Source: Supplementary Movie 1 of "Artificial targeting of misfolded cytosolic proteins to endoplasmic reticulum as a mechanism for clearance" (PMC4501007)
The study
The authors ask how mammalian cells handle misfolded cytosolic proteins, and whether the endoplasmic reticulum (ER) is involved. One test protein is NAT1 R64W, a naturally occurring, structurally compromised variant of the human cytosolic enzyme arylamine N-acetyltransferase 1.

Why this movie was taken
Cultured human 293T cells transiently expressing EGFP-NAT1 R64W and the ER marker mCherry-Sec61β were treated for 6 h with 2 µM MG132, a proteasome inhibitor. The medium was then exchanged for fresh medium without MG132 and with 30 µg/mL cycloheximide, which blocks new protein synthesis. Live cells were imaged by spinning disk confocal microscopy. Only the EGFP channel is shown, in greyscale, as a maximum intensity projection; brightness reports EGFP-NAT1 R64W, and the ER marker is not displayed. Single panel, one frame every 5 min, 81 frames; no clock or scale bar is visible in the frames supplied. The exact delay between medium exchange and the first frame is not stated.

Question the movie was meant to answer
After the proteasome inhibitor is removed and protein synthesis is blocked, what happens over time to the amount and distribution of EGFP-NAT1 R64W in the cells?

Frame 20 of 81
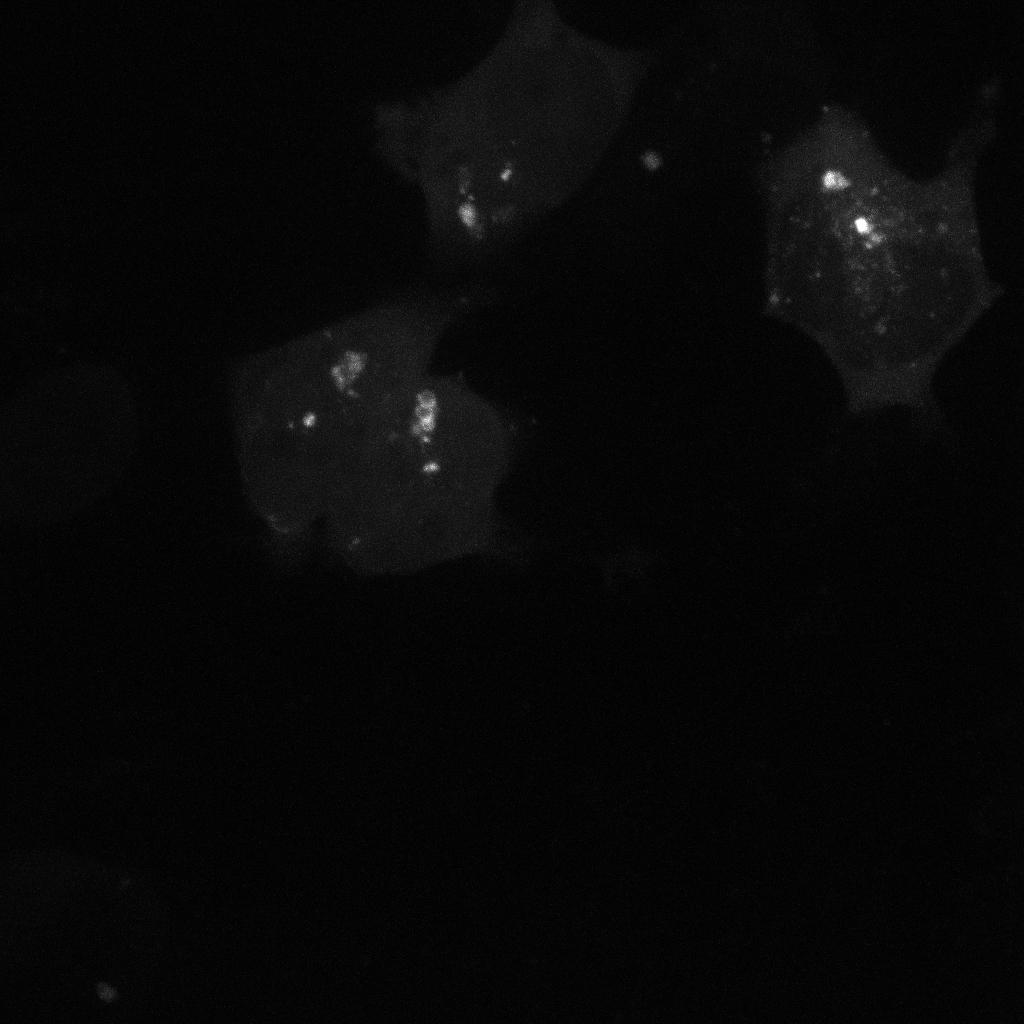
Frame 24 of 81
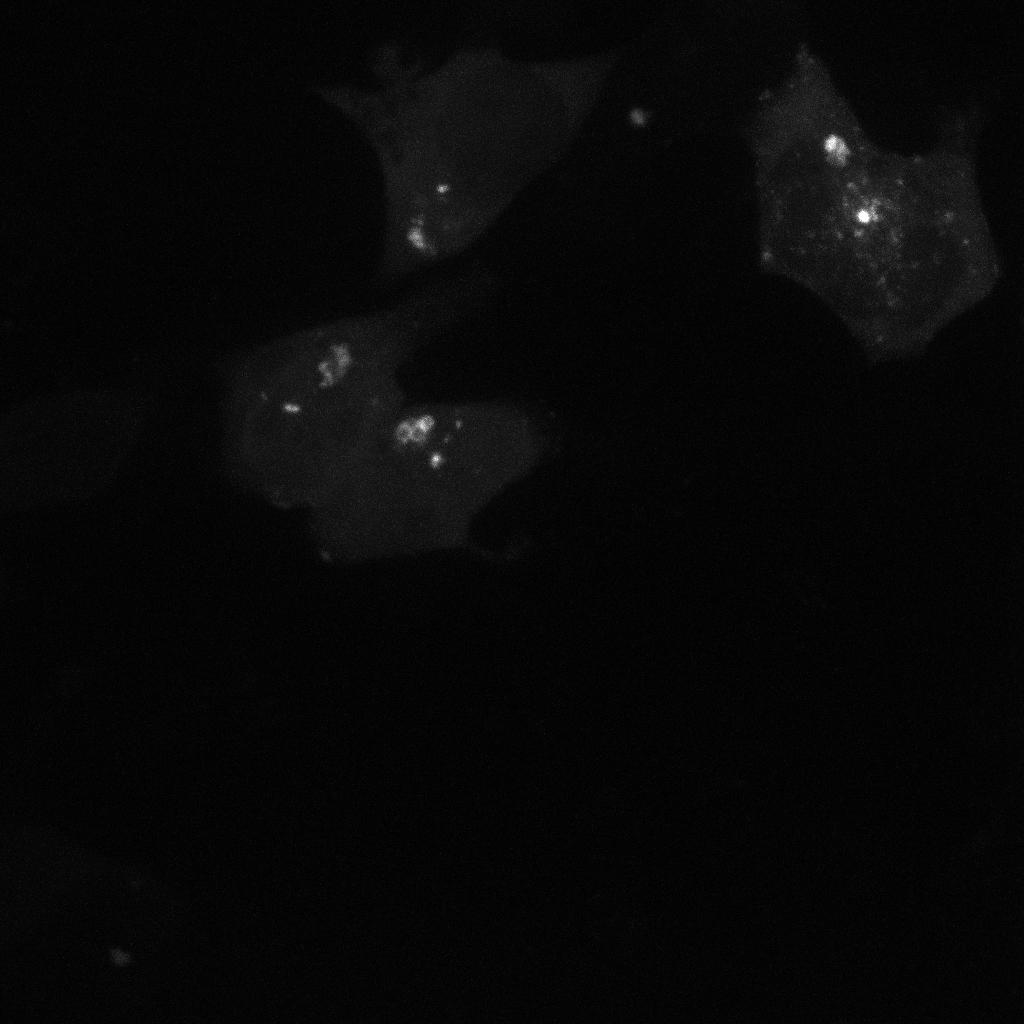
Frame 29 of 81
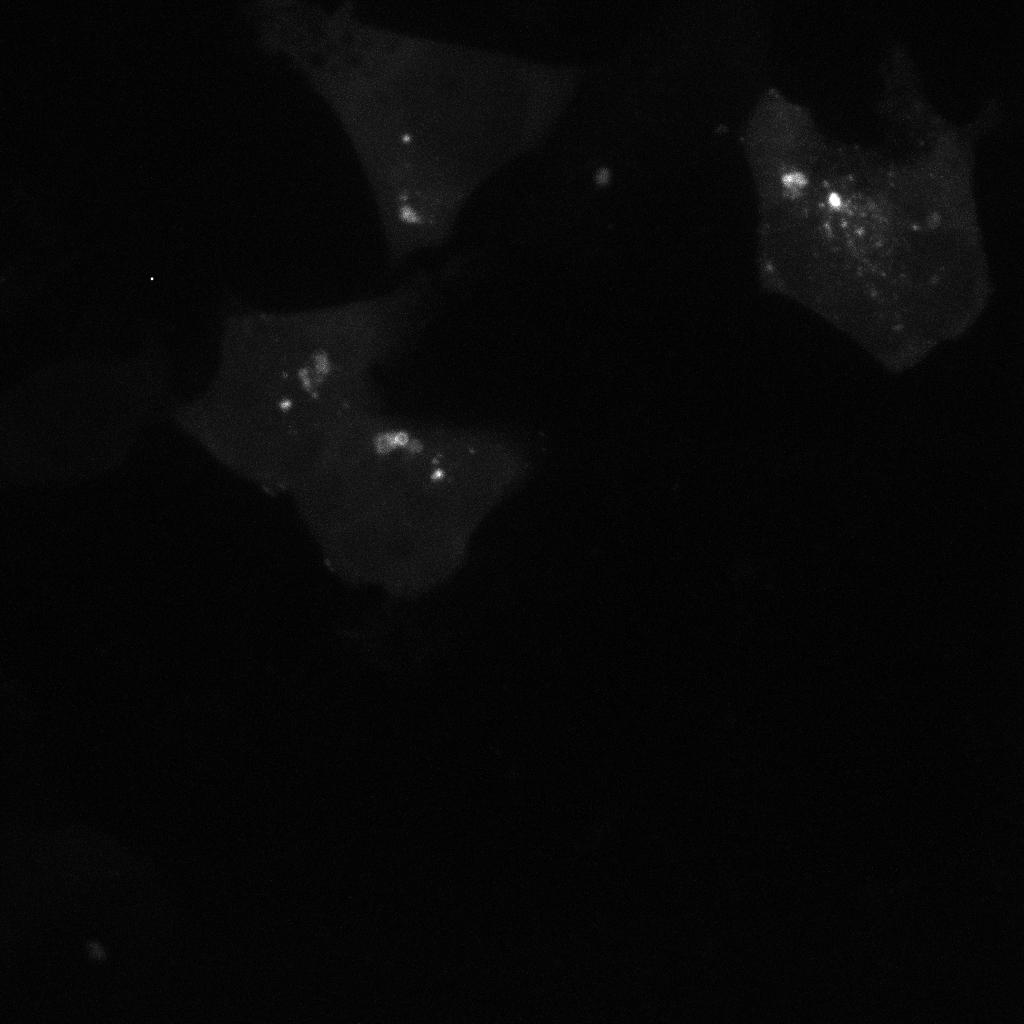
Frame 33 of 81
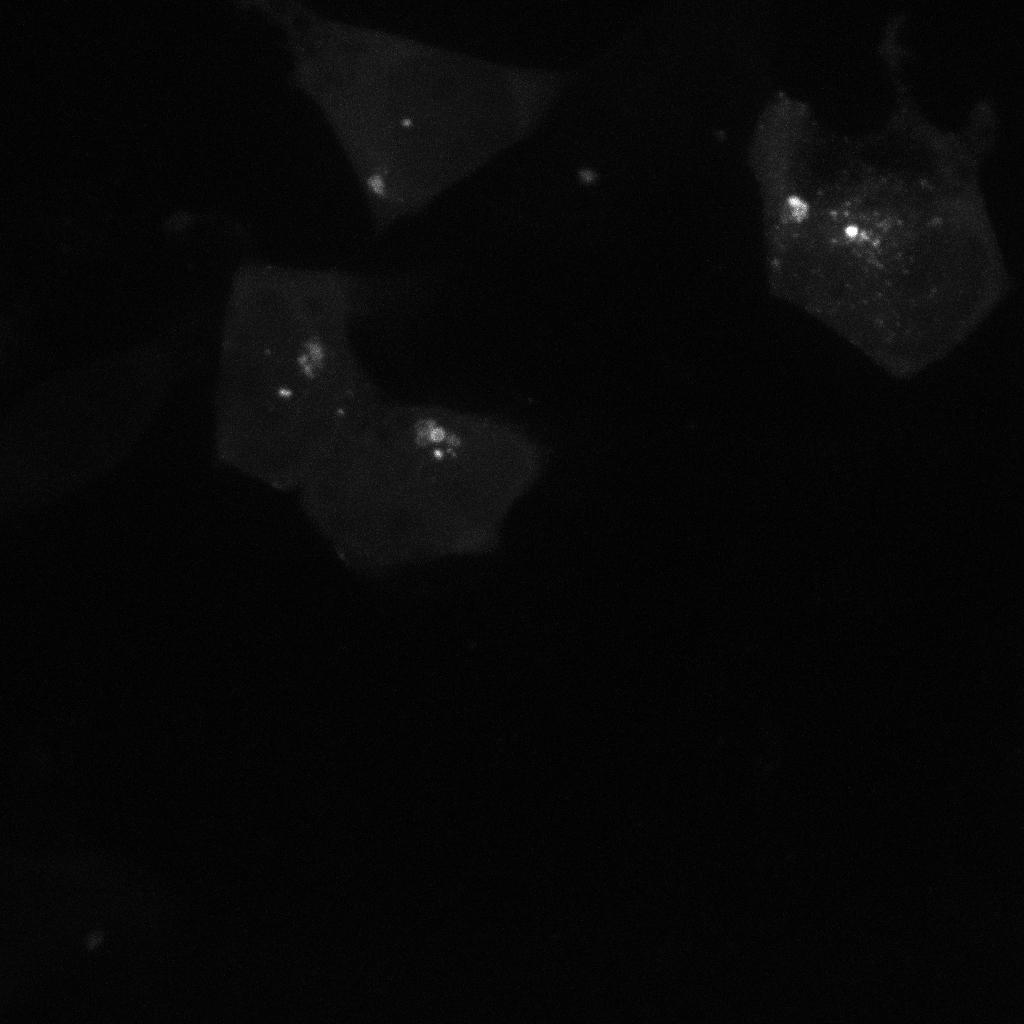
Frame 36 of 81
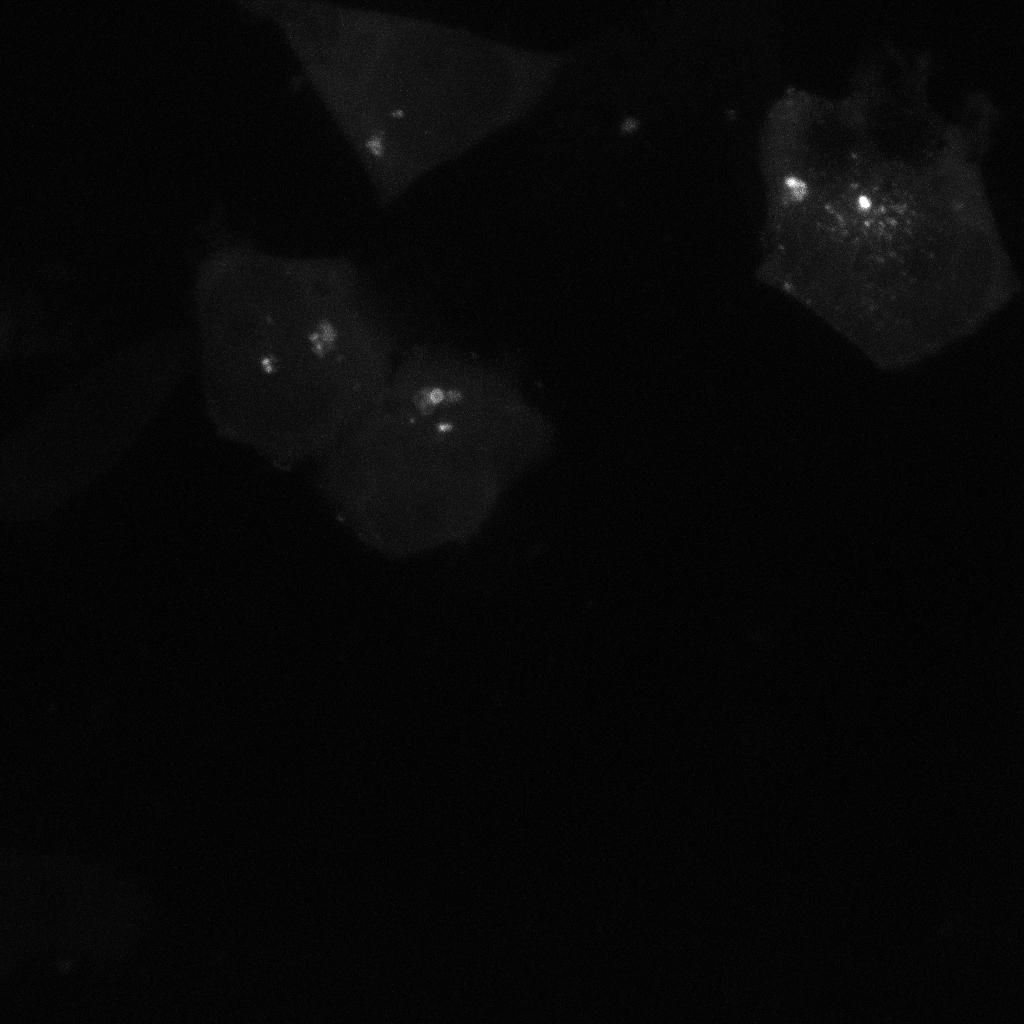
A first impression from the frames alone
Hollow-looking NAT1 R64W units empty at nearly constant diameter. Seen: several units of the cluster have bright rims and dim centres from early on (clear in frames 19-30). From about frame 43 one ring dominates. It fades to a ghost ring by frames 65-69 with almost the same outline. Inference: a solid aggregate eroded from its surface should shrink, so constant size suggests a protein coat on a lasting core or compartment, or extraction throughout a porous scaffold. The notes report that the companion ER recording shows Sec61beta-rich patches overlapping the lobed clusters, so a membrane core such as a swollen ER element, vesicle or lipid droplet is one candidate. If the core persists, the visible unit is a decorated structure rather than an aggregate of NAT1 alone. A shell left by limited antibody-like or chaperone access is not needed, because this is live EGFP.

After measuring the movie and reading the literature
Hollow protein ball fades without shrinking much
In one human cell clearing a misfolded protein, one hollow-looking ball of that protein about 1.5 micrometres wide lost about two thirds of its light while narrowing by only about a seventh, and its middle was not enriched in endoplasmic reticulum marker.

After a proteasome inhibitor is washed out and protein synthesis is blocked, 293T cells clear aggregates of a misfolded enzyme, NAT1 R64W. The first reader saw one aggregate that looked like a ring and faded without shrinking. For that one ring, in one cell, the pixels largely agree. What fills it, and what removes the protein, could not be tested: no raw z-stack, core marker or proteasome block during washout is available, and I could not see whether a core outlives the EGFP.

The ring was followed in frames 36-69. Its centre is dimmer than its rim in 31 of 34 frames, by about 10%. The dip is shallow, but these are maximum projections: a simulated solid ball of this size never gives a dip, and shells fit the measured profiles better. Shell thickness is not resolved.

Between frames 38-42 and 58-63 its light falls by 66% and its rim by 56%, while its radius falls by 14%. Erosion from outside would have shrunk it about twice as much and left its brightness nearly unchanged. Pooled profiles extend the trend to frames 67-69, but single-frame sizes there are unstable, so the final 'ghost' stage is weaker evidence. 'Nearly constant' is fair; 'constant' is not.

The two-colour version of the same recording tests the proposed ER core. The marker Sec61beta is lower inside the ring than around it in 34 of 34 frames, median ratio 0.77 against 0.99 nearby, with a bright ER patch alongside. But only 3 of 34 frames are darker than all six surrounding sectors, and 9% of nearby positions look as low. So the ring is not enriched in ER marker; a true ER hole is only likely. An ER core is disfavoured. An intrinsically hollow inclusion, or a coat on some non-ER body, remains.

Two or three neighbouring units look hollow by eye in frames 1-24, unmeasured; their Sec61beta ratios are mixed and my ring counter was unspecific. Movie 3 gives no clear repeat.

The paper reports disappearance, co-migration with Sec61beta, and clearance of some puncta lacking it, but I found no hollow form or inclusion size in Fig. 4 or Supplementary Fig. 3. Hollow condensates are known for TDP-43 and poly-PR. This is a new case of a known kind, resting on one object.

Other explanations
(a) Coat on a non-ER body (lipid droplet, lysosome/amphisome, swollen mitochondrion): for, round, stable size, low Sec61beta, and partial LC3B overlap in 12/44 MG132-treated COS7 cells. Against, Rab7 negative in 40/40 such cells, and a thin coat usually predicts a deeper dip, though blur keeps it open. About 26% overall.
(b) ER element or whorl as core: against, Sec61beta lower inside in 34/34 frames with its patch to one side; a very swollen lumen could still look dark. About 8%.
(c) Ring of separate particles or a projection: against, near-circular outline through about 165 min of movement; raw z-stacks needed. About 10%.
(d) Solid porous body drained evenly: explains stable size, not the dip. About 10%.
(e) Solid body eroded from outside: contradicted for this ring to frame 63.
(f) Noise, codec, saturation or focus: 31/34 dips in one direction argue against noise, though frames share one object and are not independent biological samples; ring is unsaturated. Bleaching may add dimming. About 5%.

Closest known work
PMC12688062 (opened, passages), nearest: RNA-binding-deficient TDP-43 forms hollow-looking, Hsp70-cored liquid shells in yeast; same geometry, different protein and organism; it also says condensates can be hollow by trapping dilute phase. Left as new: a hollow-looking inclusion of NAT1 R64W in a human cell, beside but not enriched in ER marker, fading with little shrinkage after inhibitor washout.
PMC4501007 (opened, source): same inclusions and clearance; no hollow form.
PMC11465050 (opened, passages): nuclear poly-PR condensates with hollow centres; its cytoplasmic ones were not hollow.
PMC11536049 (opened): GFP-250 and cBSA aggresomes in MG132-treated HEK293; no shells or clearance reported.
PMC12009431 (abstract only): hollow TFG condensate at the ER-Golgi interface; a native secretory-pathway protein.

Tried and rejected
Automatic ring counting: unspecific. It gave 0.075 hits per synthetic solid cluster but only 0.93 per synthetic hollow triplet, missed the cluster in three of 12 sampled frames, and fired on gaps between puncta in the right-hand cell and on Movie 3 texture. Core outlasting EGFP: ring lost after frame 69, no trackable hole. Sec61beta at other EGFP peaks: ratios mixed, no rule; at hits on the sibling units 0.57 to 1.31, so ER depletion is not shown for siblings. Single-frame size fits in frames 64-69: unstable. Searches for hollow inclusions on droplets or vacuoles, and for constant-size clearance, found no direct match; the search covers open titles and abstracts only.

